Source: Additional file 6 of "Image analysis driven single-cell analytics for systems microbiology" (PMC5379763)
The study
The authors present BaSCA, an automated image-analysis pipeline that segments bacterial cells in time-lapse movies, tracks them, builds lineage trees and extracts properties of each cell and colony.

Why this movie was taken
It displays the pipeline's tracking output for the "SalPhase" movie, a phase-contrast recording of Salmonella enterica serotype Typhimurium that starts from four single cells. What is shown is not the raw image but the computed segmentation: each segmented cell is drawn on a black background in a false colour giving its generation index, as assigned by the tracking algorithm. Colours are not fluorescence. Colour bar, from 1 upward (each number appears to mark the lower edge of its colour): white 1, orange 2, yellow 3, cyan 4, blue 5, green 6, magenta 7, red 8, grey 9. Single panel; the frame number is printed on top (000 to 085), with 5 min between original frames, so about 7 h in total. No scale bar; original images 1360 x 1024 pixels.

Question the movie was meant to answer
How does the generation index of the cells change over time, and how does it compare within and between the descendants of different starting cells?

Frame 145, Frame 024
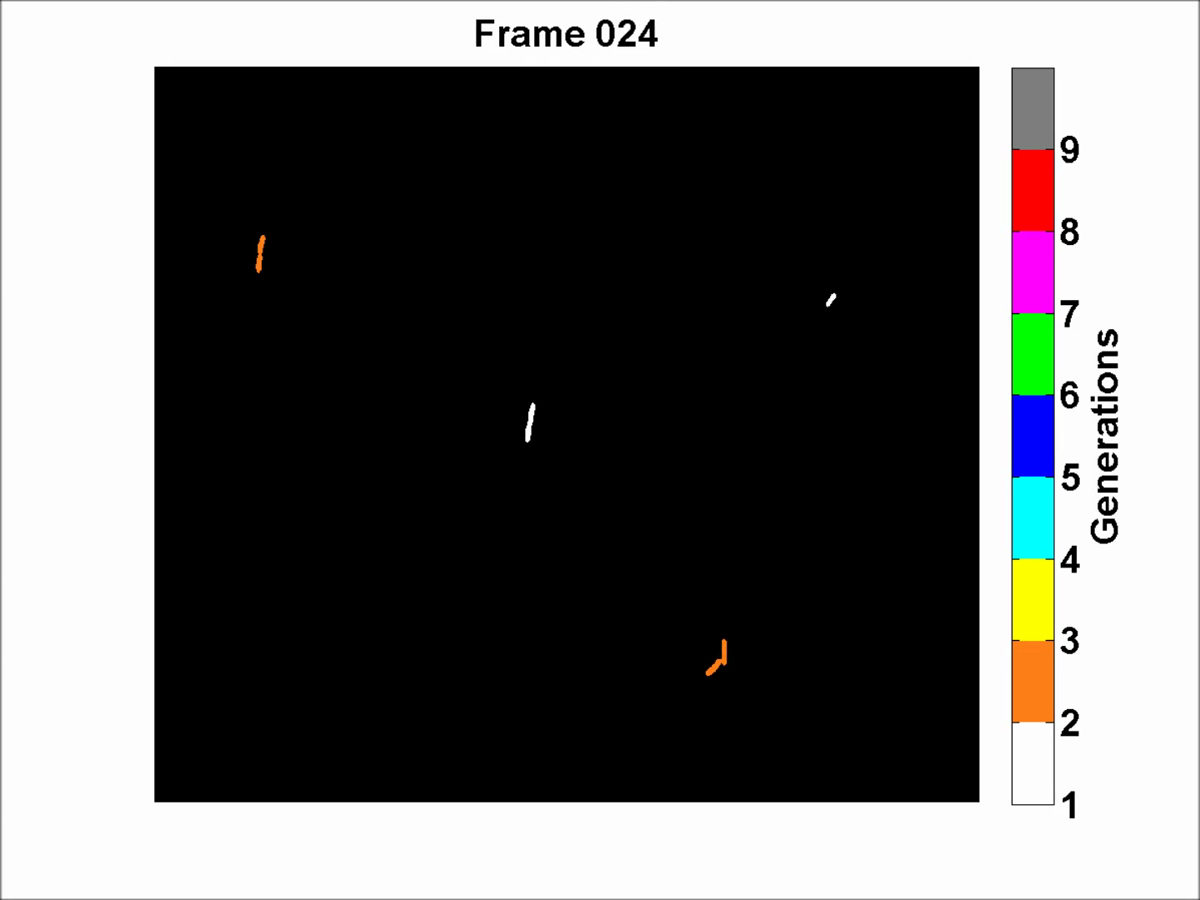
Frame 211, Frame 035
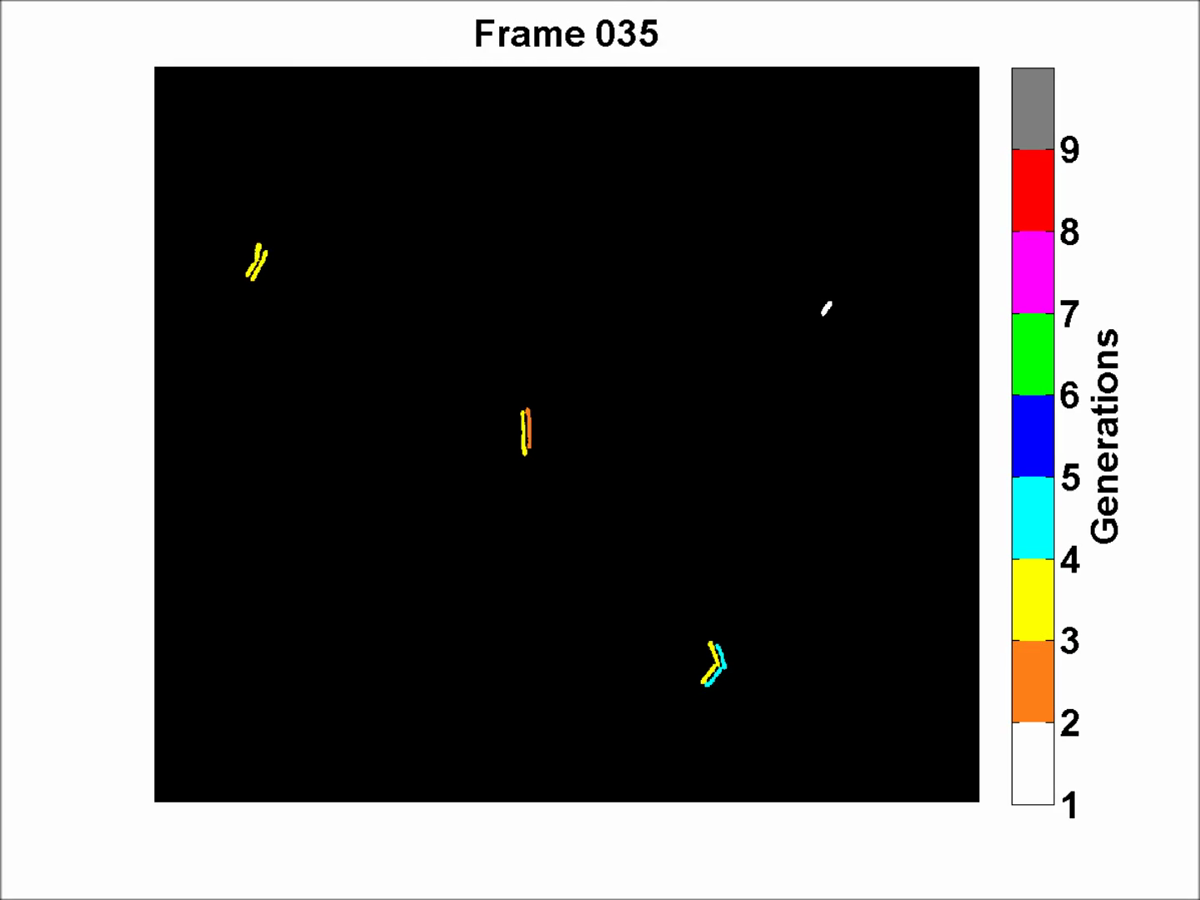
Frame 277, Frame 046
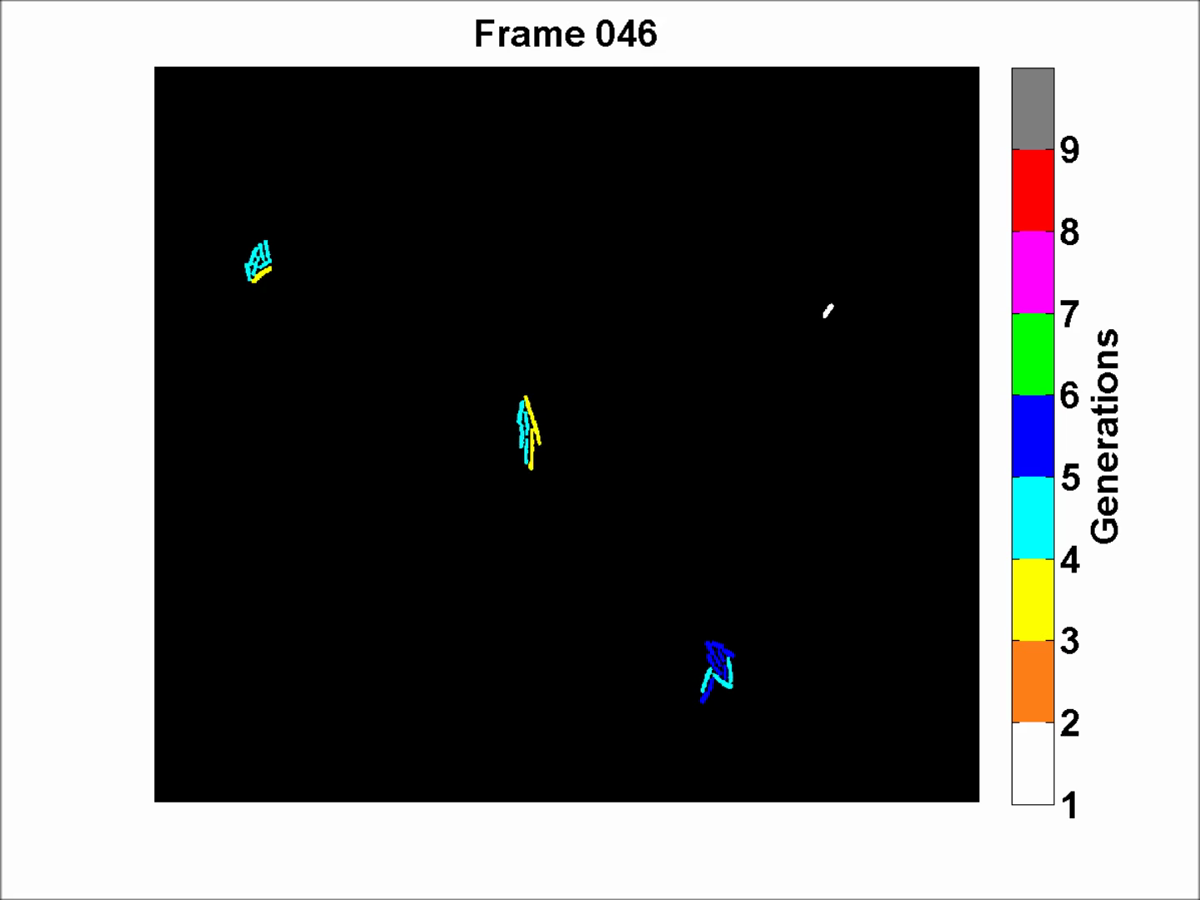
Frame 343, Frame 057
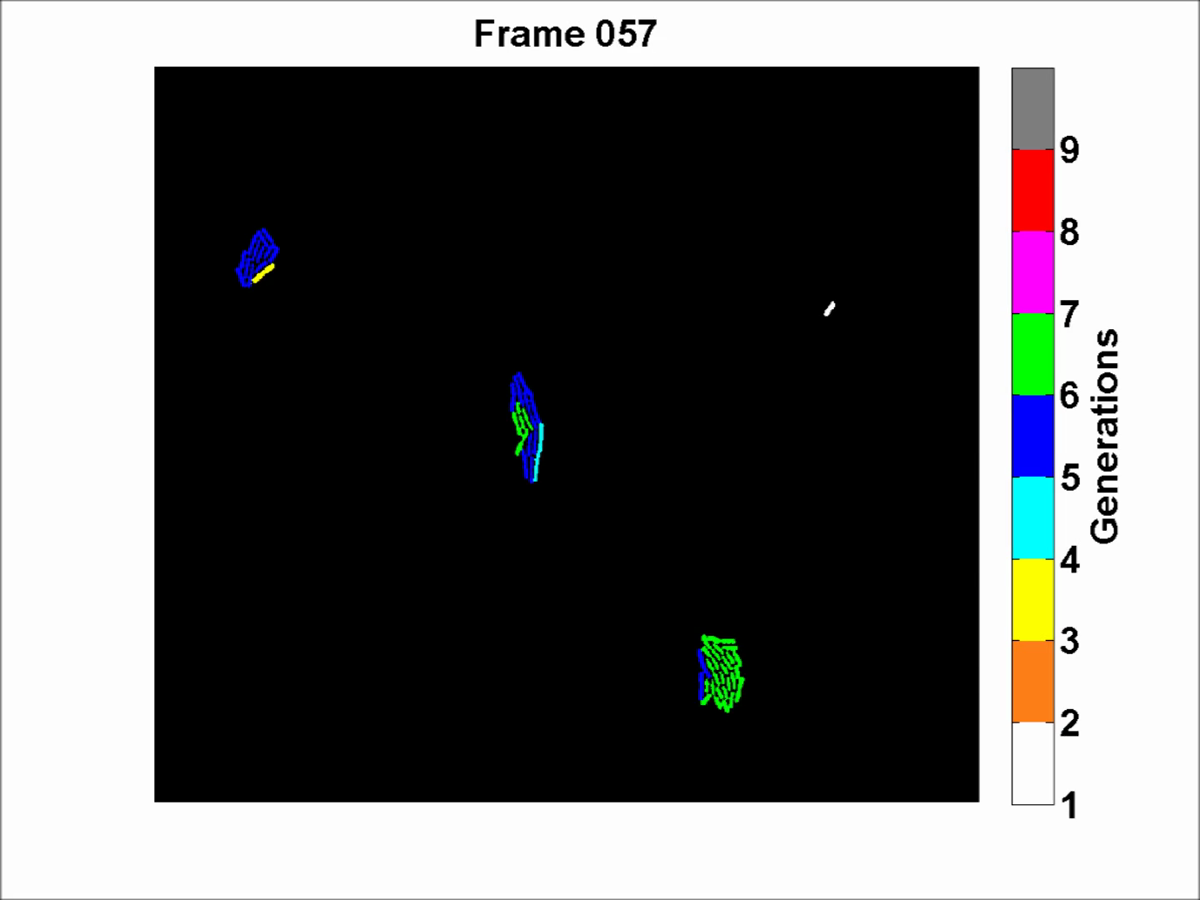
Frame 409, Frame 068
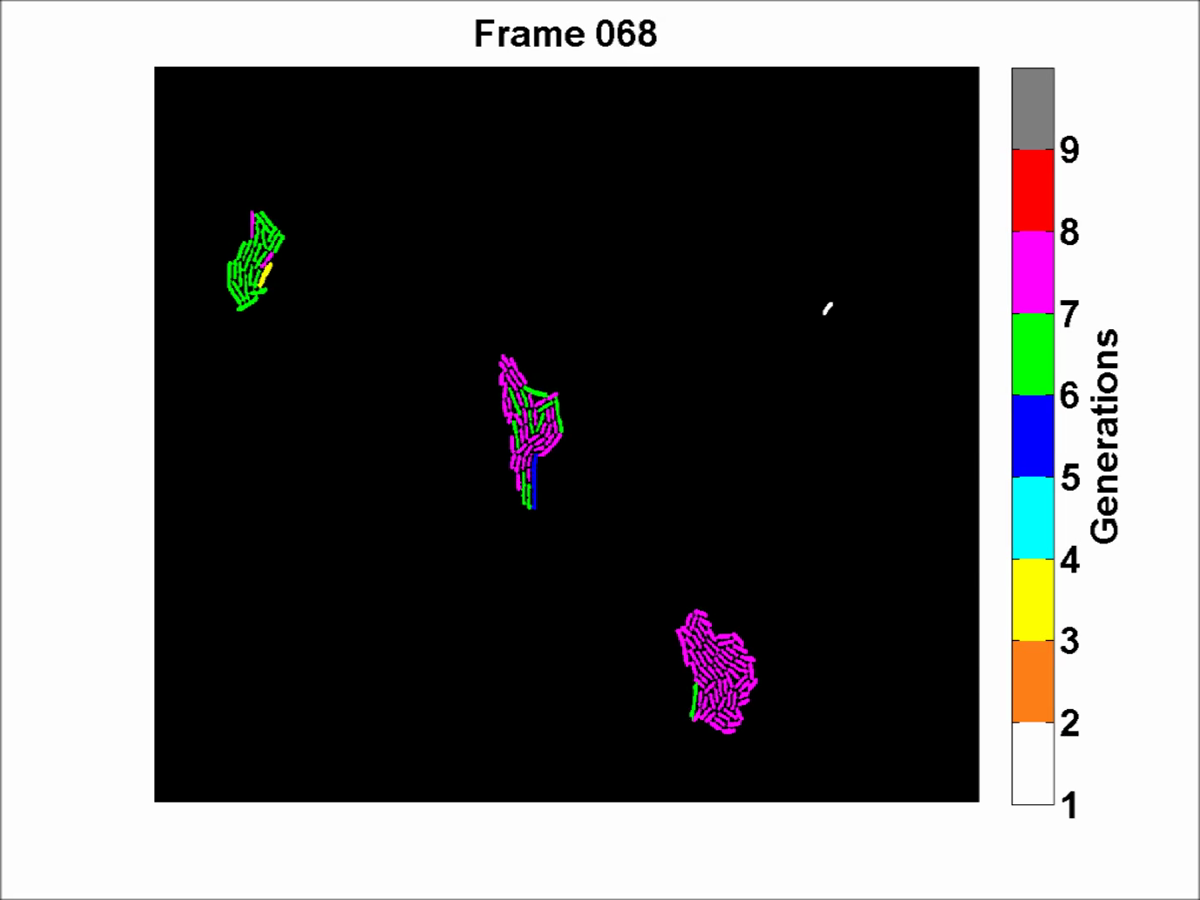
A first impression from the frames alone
One branch keeps delaying septation for several generations without slowing growth. Seen: the central founder grows long before dividing. Its late generation 2 daughter gives an unusually long generation 3 pair, then a long generation 4 straggler, then a generation 5 filament still undivided at clock Frame 068. The opposite branch keeps cycling. My notes from the raw phase recording found no clear gap in the filament until about 345 min. Inference: growth and division are uncoupled along one branch, and the delayed state may be passed on, through excess length, a limited division component, unresolved chromosomes or a damaged pole. A simple adder or sizer should erase a size deviation rather than sustain it for generations.

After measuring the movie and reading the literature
One cell line divides late four times running
In one Salmonella colony, four successive cells of a single line each divided later and longer than their own sister while growing at a similar rate, and two of the four visibly carried a tiny bud-like knob on the cell end passed down that line; whether the knob matters is untested.

What cannot be tested comes first: the movie has no marker for the division ring, DNA or stress, and I tracked one lineage. The cause is open.

The branch itself is real. In the central colony, four of four successive cells in one line divided later than their own sisters. After the founder divides (frame 28), two equal daughters separate after 30 and about 55 min. The late one's upper daughter grows from 41 to 79 pixels before dividing (50 min); its smaller sister divides at about 47 pixels (40 min). The 79-pixel cell splits evenly: one half divides after 25 min at 56 pixels, the other after 50 min at 82. That cell again gives similar halves: one divides after 20 min at 57 pixels, the other becomes the tail filament, 77 pixels before a gap shows at frame 70. Its halves divide after 15 and 25 min. Growth is similar in late and prompt cells, though the last filament may be slightly slow.

Everything at 60 pixels or more in the sampled frames belongs to these four cells; the other colonies reach at most 45 and 54. Two cautions: crowded interior cells break up in my segmentation, and the prompt sisters (56-57 pixels) are also longer than cells in the other colonies.

Inherited length cannot explain the delay alone, since sisters born alike in three of three pairs behave differently. The first reader's "long pair" is half right: one of the two became exceptional.

The raw images also show a small round knob with a pale neck on the new pole of the late cell's upper daughter, appearing at that division. It passes to the next late cell, and profiles resolve it until about frame 55; the sister's pole lacks it. So it is seen on two of four late cells. It was not visible on the first, is unresolved on the last, and the next cell to inherit that end was not delayed to great length. Only two independent inheritance choices support a pole link, which chance would match one time in four.

My best reading is a temporary defect passed to one daughter, possibly tied to that pole. A run of chance or a segregating DNA problem remain serious rivals.

The paper shows wider division lengths and long outliers in this colony, but the text I read does not describe the branch or knob; Figs 10 and 12-14 were not opened. The nearest work links minicells to slow sisters in E. coli lacking MinC, and persistent polar rings to long cells in B. subtilis lacking MinD. The second recording has long cells whose ancestry I did not trace.

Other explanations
1. Chance run of noisy division times, picked out afterwards from three colonies: about 25%. For: n=1 line, and all colony 2's early cells are rather long. Against: added length is about 2-3 times the sister's in three successive rounds (38 v 16, 40 v 14, 32 or more v 10 px).
2. Unresolved chromosome, DNA damage or SOS state segregating to one daughter: about 20%. Fits one-sided inheritance and recovery; untestable in phase contrast.
3. Mechanical or edge effect on the outer flank: about 8%. UU and ULU lie on the same flank and divide sooner.
4. Inherited excess length alone: about 5%. Equal-length sisters differ, and colony 3's 54 px cell gives daughters that divide at about 38 and 42 px. Inherited length does plausibly explain why UU and ULU divide promptly yet long.
5. Tracking or missed-septum artefact: about 2%. Raw images show continuous rods and the late gaps.
6. An evenly diluted shortage of a division component is disfavoured, since both daughters should show it.

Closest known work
Nearest: PMC6147132 (opened, selected passages), E. coli minC deletion: sibling mothers that make a minicell have longer doubling times than siblings that do not, and minicells come more often from old poles. Same: minicell-like body and a slow sister. Different: a mutant, and its producers' daughters divide faster, whereas here lateness recurred.
PMC7078482 (opened, selected passages), B. subtilis: polar FtsZ rings persist without MinD; cells elongate, with occasional very long cells and compensating quick divisions.
PMC4121188 (opened, selected passages), E. coli minB mutants: longer, more random division waiting times without a growth defect.
PMC8557071 (opened by keyword only): related movie analytics; passages returned do not address this.
PMC2844427, PMC6133276, PMC6018433: titles and openings only.
Left as new: only that one line in an otherwise normally dividing Salmonella colony shows recurrent one-sided delay along a knob-bearing pole, n=1.

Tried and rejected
Mask-derived lengths rejected because cells merge. A first right-edge taper failed from frame 52; replaced by an axis-aligned profile, whose frames 41-43 and 69 are unreliable. Knob on G2R before frame 38: looked for, not seen. Continued delay at the tail tip after frame 75: looked for, not found. Colony-wide pedigrees and mother-daughter correlation: not completed, interior cells fragment. Multi-SalPhase: screened, not tracked. My earlier statement that only the founder otherwise exceeded 55 px was wrong: UU and ULU reach 56-57 px.

